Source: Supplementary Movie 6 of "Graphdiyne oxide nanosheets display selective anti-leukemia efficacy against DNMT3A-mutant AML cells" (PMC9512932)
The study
The authors treat human AML cell lines, with or without mutations in the DNA methyltransferase gene DNMT3A, with two carbon nanosheet materials, graphdiyne oxide (GDYO) and graphene oxide (GO), and examine the cells' behaviour and actin cytoskeleton.

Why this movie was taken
It is one of six live-imaging movies covering two cell lines (OCI-AML3, DNMT3A-mutant; HL-60, DNMT3A wild-type), each given PBS, GDYO or GO. This one is HL-60 with GO. The cells express Lifeact-tdTomato, which labels F-actin, and sit on fibronectin-coated glass. Single panel, TIRF microscopy, shown in false colour; no colour key is printed, but blue-violet is presumably low signal and red-orange high. The methods say nanosheets were added at time zero and images taken every 10 min over 48 h; the caption says "48 h". The file has only 39 frames (about 16 distinct), so which times they cover is unsure. No clock or scale bar; GO dose not stated for this movie.

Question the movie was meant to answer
What happens to the F-actin signal and its distribution in HL-60 cells exposed to GO?

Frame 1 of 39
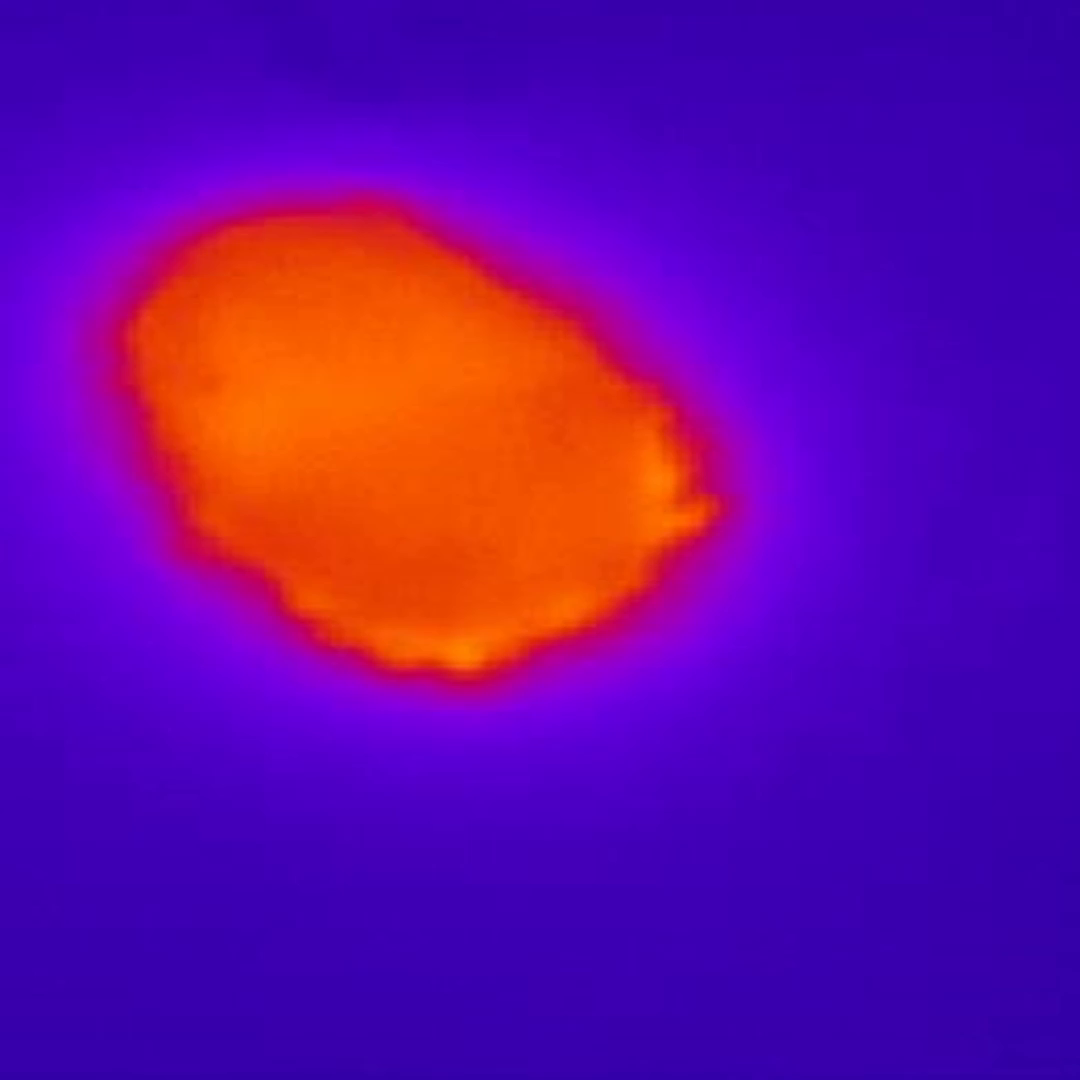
A single HL-60 cell, a human promyelocytic leukaemia cell with normal DNMT3A, is pressed against fibronectin, and Lifeact-tdTomato reports the F-actin near its underside. HL-60 cells usually grow in suspension, but integrins can hold them on fibronectin. In leukocytes generally, Arp2/3-branched actin pushes the edge outward, formins build bundles for thin projections, and a myosin II-tensioned cortex pulls the rest in, with filaments turning over in seconds to minutes. The experiment asks whether graphene oxide, whose sheets could touch the membrane, interfere with adhesion or be taken up, shifts that balance.

At this point the cell is attached and intact, with a broad oval footprint and strong signal throughout. F-actin is modestly enriched in patches along one end, where the margin is ruffled and sends out a short pointed projection, while the opposite end is smoother. That suggests local protrusion and perhaps a front, although one frame cannot show direction, and retraction could also leave a ragged edge. The even interior signal is probably basal cortex plus unbound Lifeact; the glow around the cell suggests some light from above the contact plane. No stress fibres are resolved, as expected for a leukocyte. Because the true time is uncertain, this may not be an untreated baseline.

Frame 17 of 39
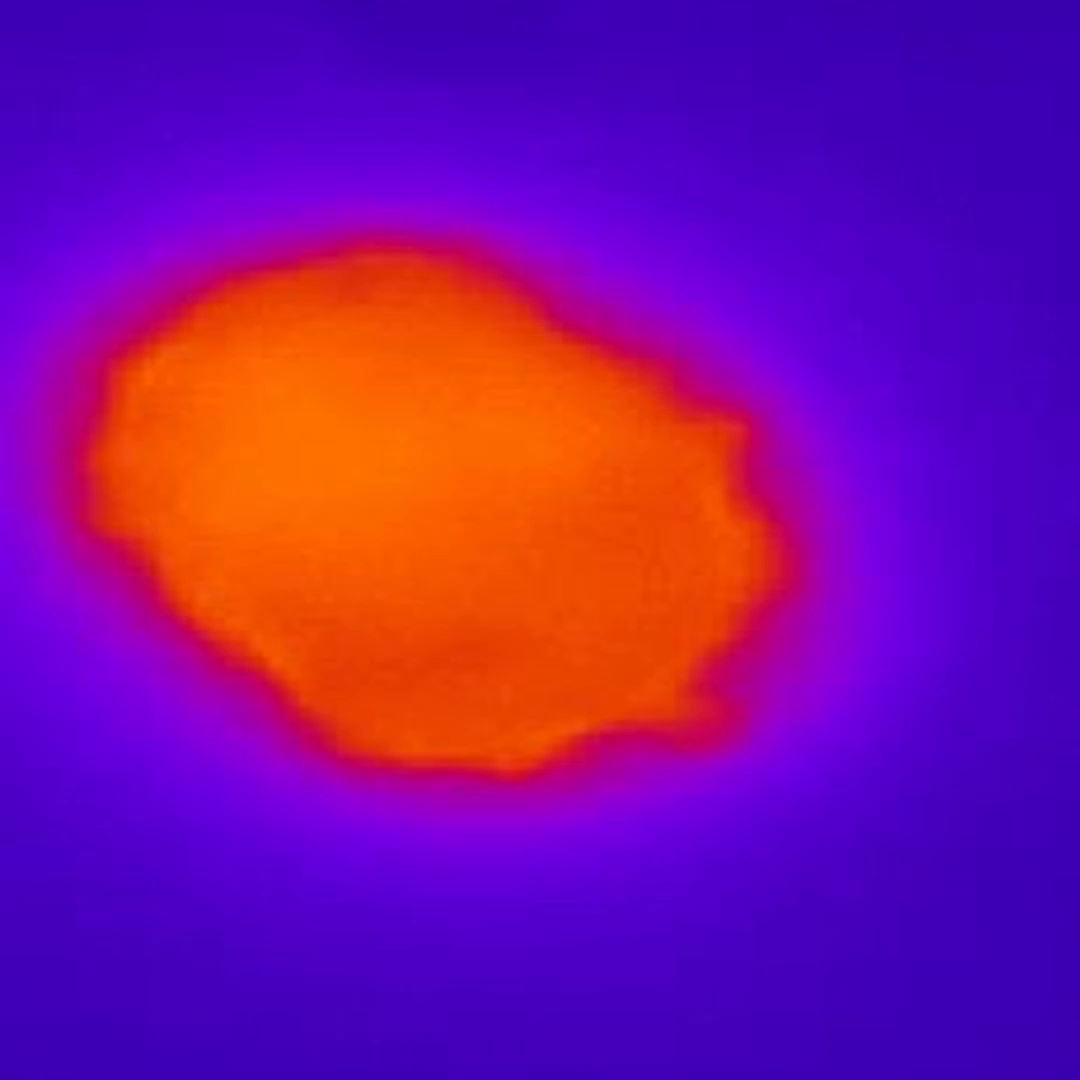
The HL-60 cell is still adhering and has spread under graphene oxide, with no sign of F-actin collapse. Its footprint is about 40% larger in area. It has advanced along one flank and at both ends, while the shoulder of the smooth end has drawn back a little. Probably branched actin pushed the membrane out, new integrin contacts held it, and the cortex pulled in elsewhere. The image was held unchanged until this jump, so the speed and route of spreading are unknown. The outline is close to the old one enlarged by a sixth to a fifth, so a change of magnification cannot be ruled out, and stage drift could account for part of the shift.

At the ruffled end, the pointed projection and F-actin-rich edge patches have given way to blunter lobes, one of them dim and perhaps thin or poorly attached. Filaments there have been dismantled or redistributed, as expected if turnover continues. Lifeact signal is now slightly strongest in a broad zone toward the opposite end, because the edge patches, about a fifth brighter than the interior before, now barely exceed it. The interior is as bright as before over a larger area, so more Lifeact-labelled actin lies near the glass. The outer edge is softer, which suggests slight defocus or more out-of-plane light. Spreading by one cell cannot by itself be assigned to graphene oxide.

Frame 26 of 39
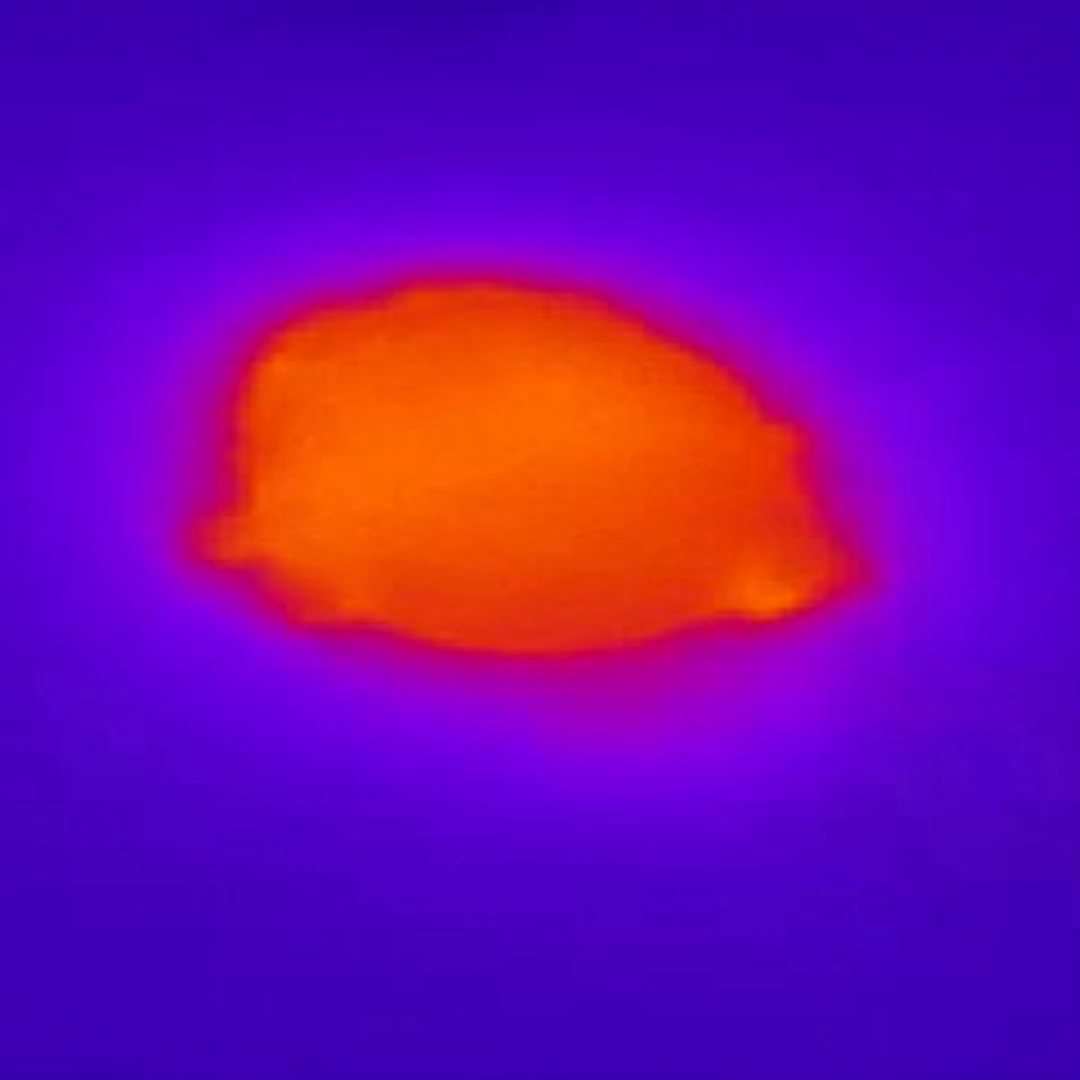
The HL-60 cell has now pulled in much of its contact area, reversing the earlier spreading: its footprint is about a third smaller and narrower, back near its starting area. The long flank between the two ends and most of the formerly smooth end have withdrawn, while the opposite flank has advanced slightly toward the ruffled end. Probably myosin II tension in the cortex outpaced protrusion where integrin contacts released. The previous image was held until this one, so the speed of the contraction is unknown. A faint haze beyond the withdrawn flank could be membrane lifted off the fibronectin.

A pointed projection now marks each end. These may be newly pushed out, or corners still anchored while the edge between them retracted. Near the ruffled end's tip, F-actin has gathered into a compact bright focus, so edge enrichment has partly returned; a ruffle, a contractile fold or an adhesion-linked patch could each produce it. The broad interior signal persists at almost the same level, arguing against wholesale filament loss. Graphene oxide is not visible here, so uptake or contact at the focus remains speculation.

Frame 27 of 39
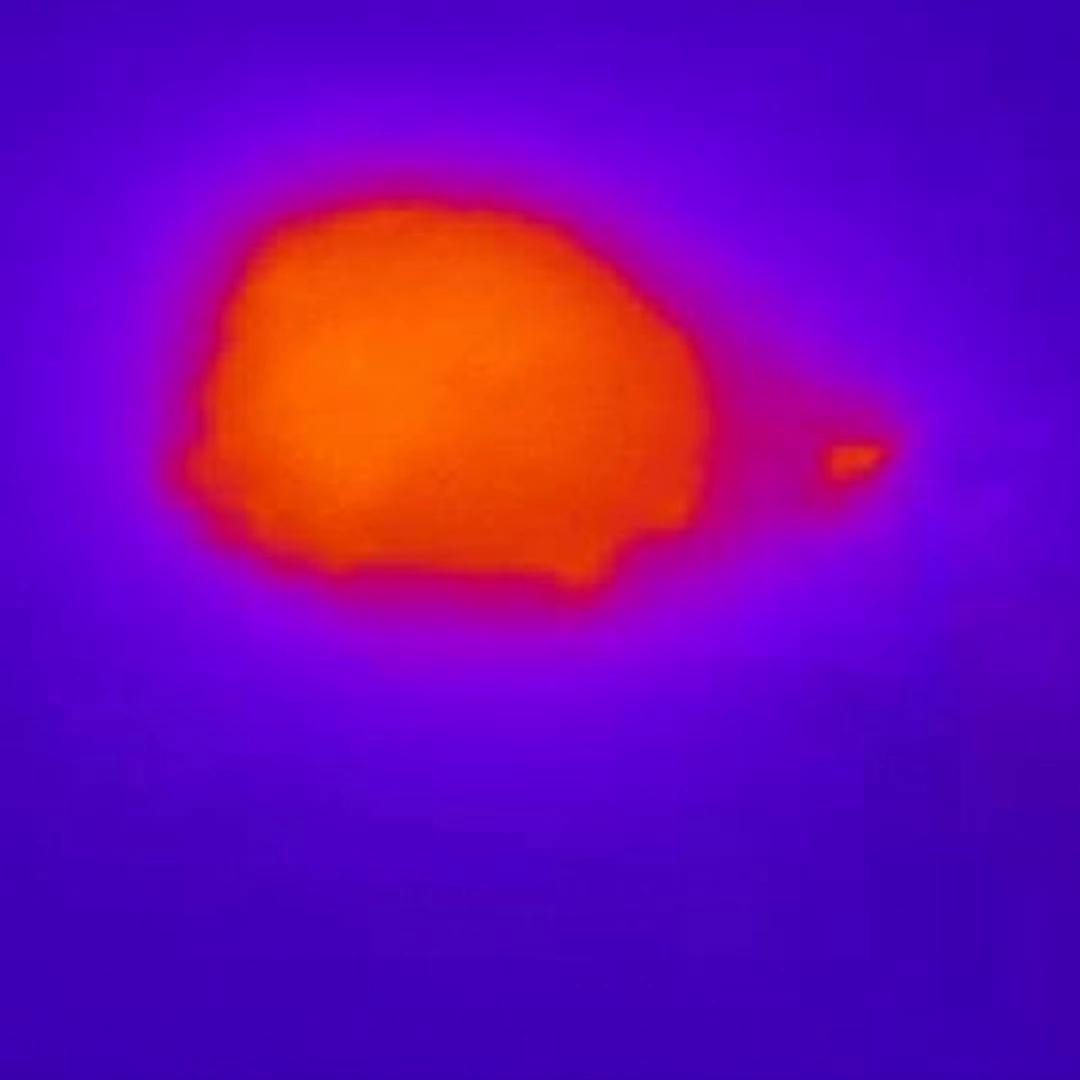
The HL-60 cell has drawn its body away from the ruffled end, leaving a small F-actin-positive patch well beyond it. The main contact has shortened and rounded by a further tenth or so, and a dim, tapering bridge with signal well above the cell's surrounding haze joins it to the patch. The bridge is probably thin membrane, lifted off the fibronectin or poor in F-actin, like the retraction tails leukocytes form when contraction outpaces integrin release. Alternatively, the patch may be pinching off as a fragment, or it may be the tip of a newly extended process.

Whether the patch stayed anchored is unsure. It lies to one side of the previous tip, and although the corner at the opposite end moved the same way, that common shift, whether drift or migration, explains only about half the displacement. Small corners on the retracting margin suggest uneven release of attachments. If the patch is a retraction remnant, the ruffled end now behaves more like a rear, which weakens my first guess that it was a front. The earlier bright focus is gone from the body; the patch may be its remnant. Strong Lifeact signal persists toward the opposite end, so this looks like contraction, not F-actin loss.

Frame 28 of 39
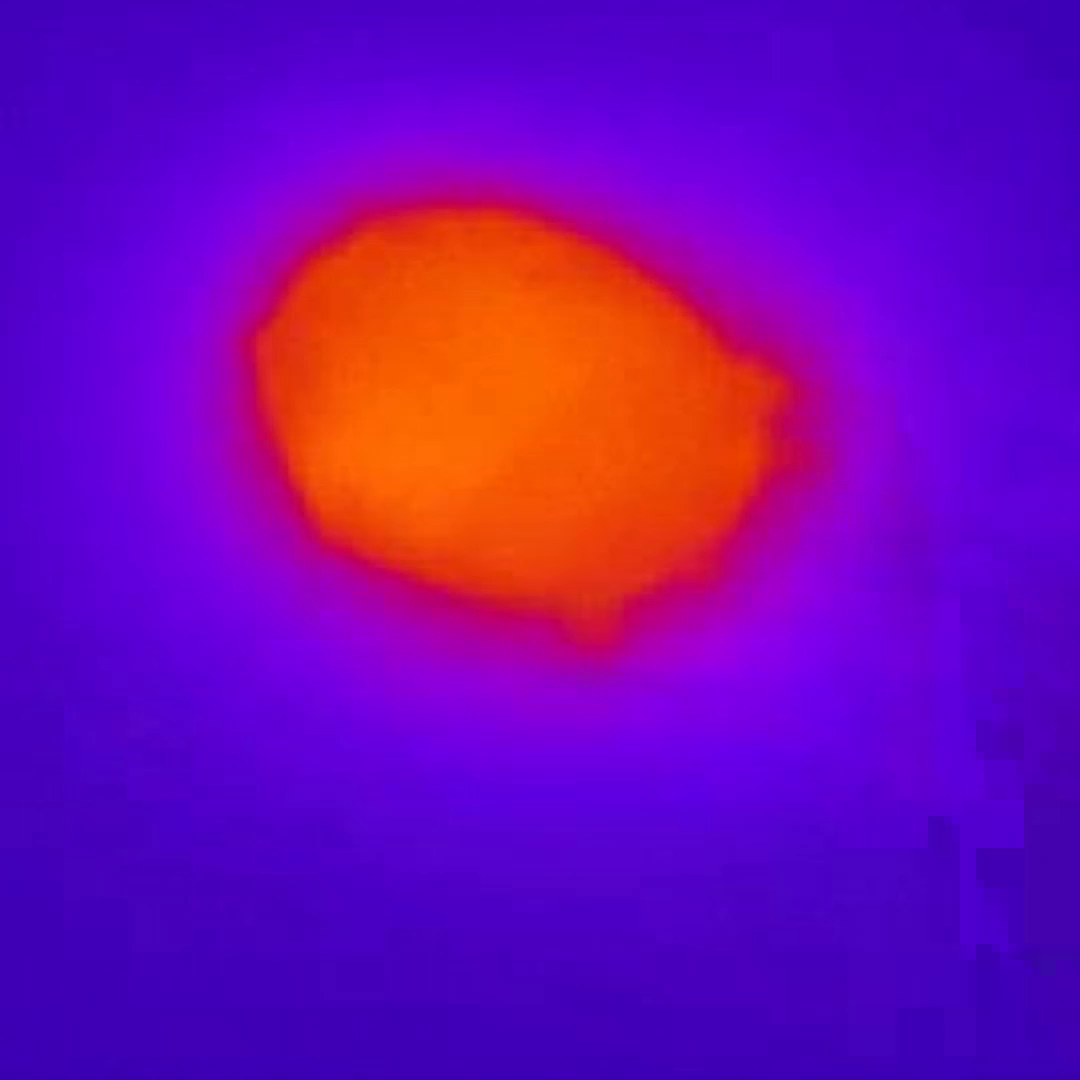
The HL-60 cell has lost its separate F-actin patch, and its contact has moved back toward the ruffled end while keeping about the same area. The patch and its dim bridge are gone, leaving short corners at that end. Probably the last integrin contacts released and the tail was drawn into the body, though the patch could also have detached or lifted out of the TIRF field; no retained fragment is visible.

The opposite end has withdrawn, especially at its lower corner, as the body advanced at the ruffled end. This weakens my last reading of the ruffled end as a rear: the cell seems to be switching which side it holds and which it contracts, without stable polarity. Drift may add to the shift but cannot explain the lost patch or the change in outline.

The strong interior Lifeact zone travelled with the body, so F-actin near the contact persists as the cell changes its footprint.

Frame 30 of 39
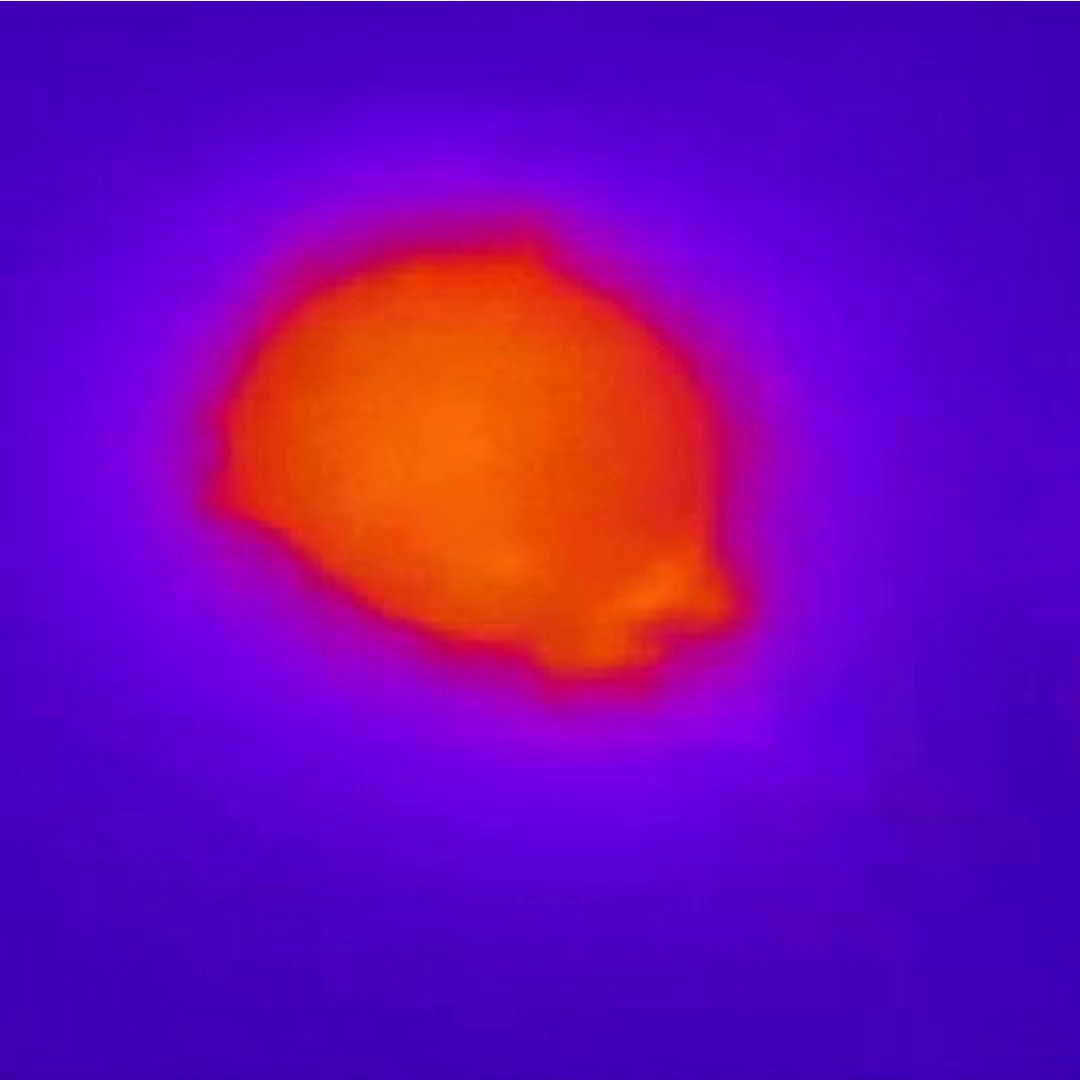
The HL-60 cell has briefly advanced between the two corners at its ruffled end, then pulled much of that end back, leaving two short lobes. The contact first filled outward there, with small F-actin-rich spots on the margin. The neighbouring edge then withdrew as signal gathered in the lobes and along the notch between them. Probably Arp2/3-driven actin pushed a ruffle out, then cortical tension drew the edge in while the lobes stayed anchored. Folded membrane could also raise the signal, and the lobes could still be protruding.

The opposite end has meanwhile regained ground, so total contact area is little changed. New pointed corners there and on one flank may be fresh protrusions or points of uneven release. This supports unstable polarity, although drift may add to the shift.

Lifeact signal has dimmed along the retreating side, perhaps from locally less F-actin or membrane lifting off the fibronectin, but the interior zone persists. The actin cytoskeleton still remodels under graphene oxide.

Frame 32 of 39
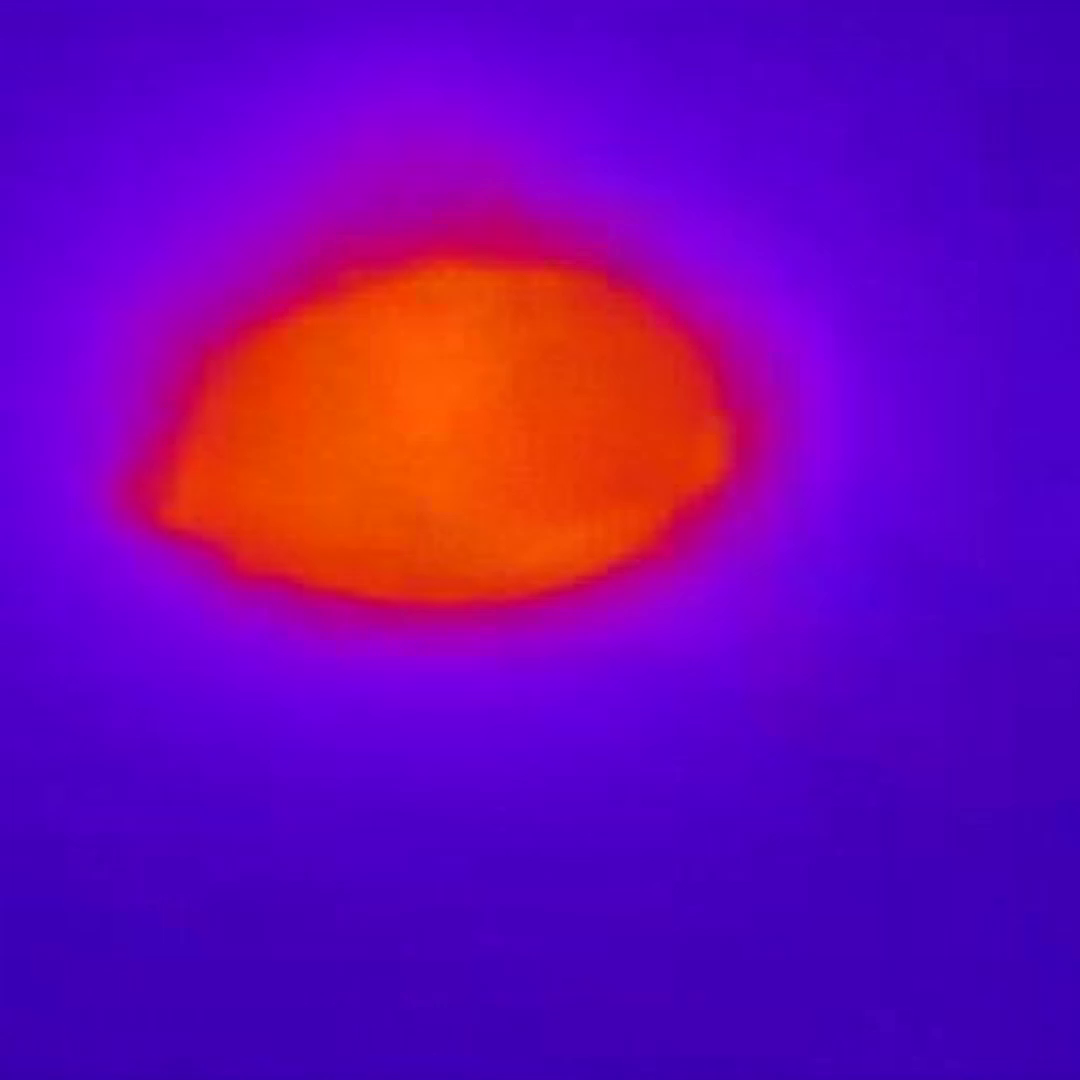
The HL-60 cell has reversed again, giving up its ruffled end while extending at the opposite one. The two lobes were first replaced by one blunt, F-actin-rich corner. That corner then withdrew, leaving a smoother margin with a faint band of Lifeact signal just inside it and a small nub on the neighbouring edge. The notch may have filled before cortical tension outpaced adhesion there, but HL-60 protrusions can advance many micrometres in a minute (PMC5614560). At ten minutes or more between images, these lobes and corners may therefore be separate protrusions. The band may be actin left from the collapsed corner, or folded membrane.

At the opposite end, a dim projection appeared and was then lost, while the contact advanced beside it into a new pointed corner. The projection was probably a thin or poorly attached protrusion exploring the fibronectin, though it could be a retraction remnant. Contact area is similar. Haze beyond one long flank suggests cell body raised off the glass.

Drift may add to the shift, but not to the reshaping. The persistent interior signal again argues against F-actin collapse.

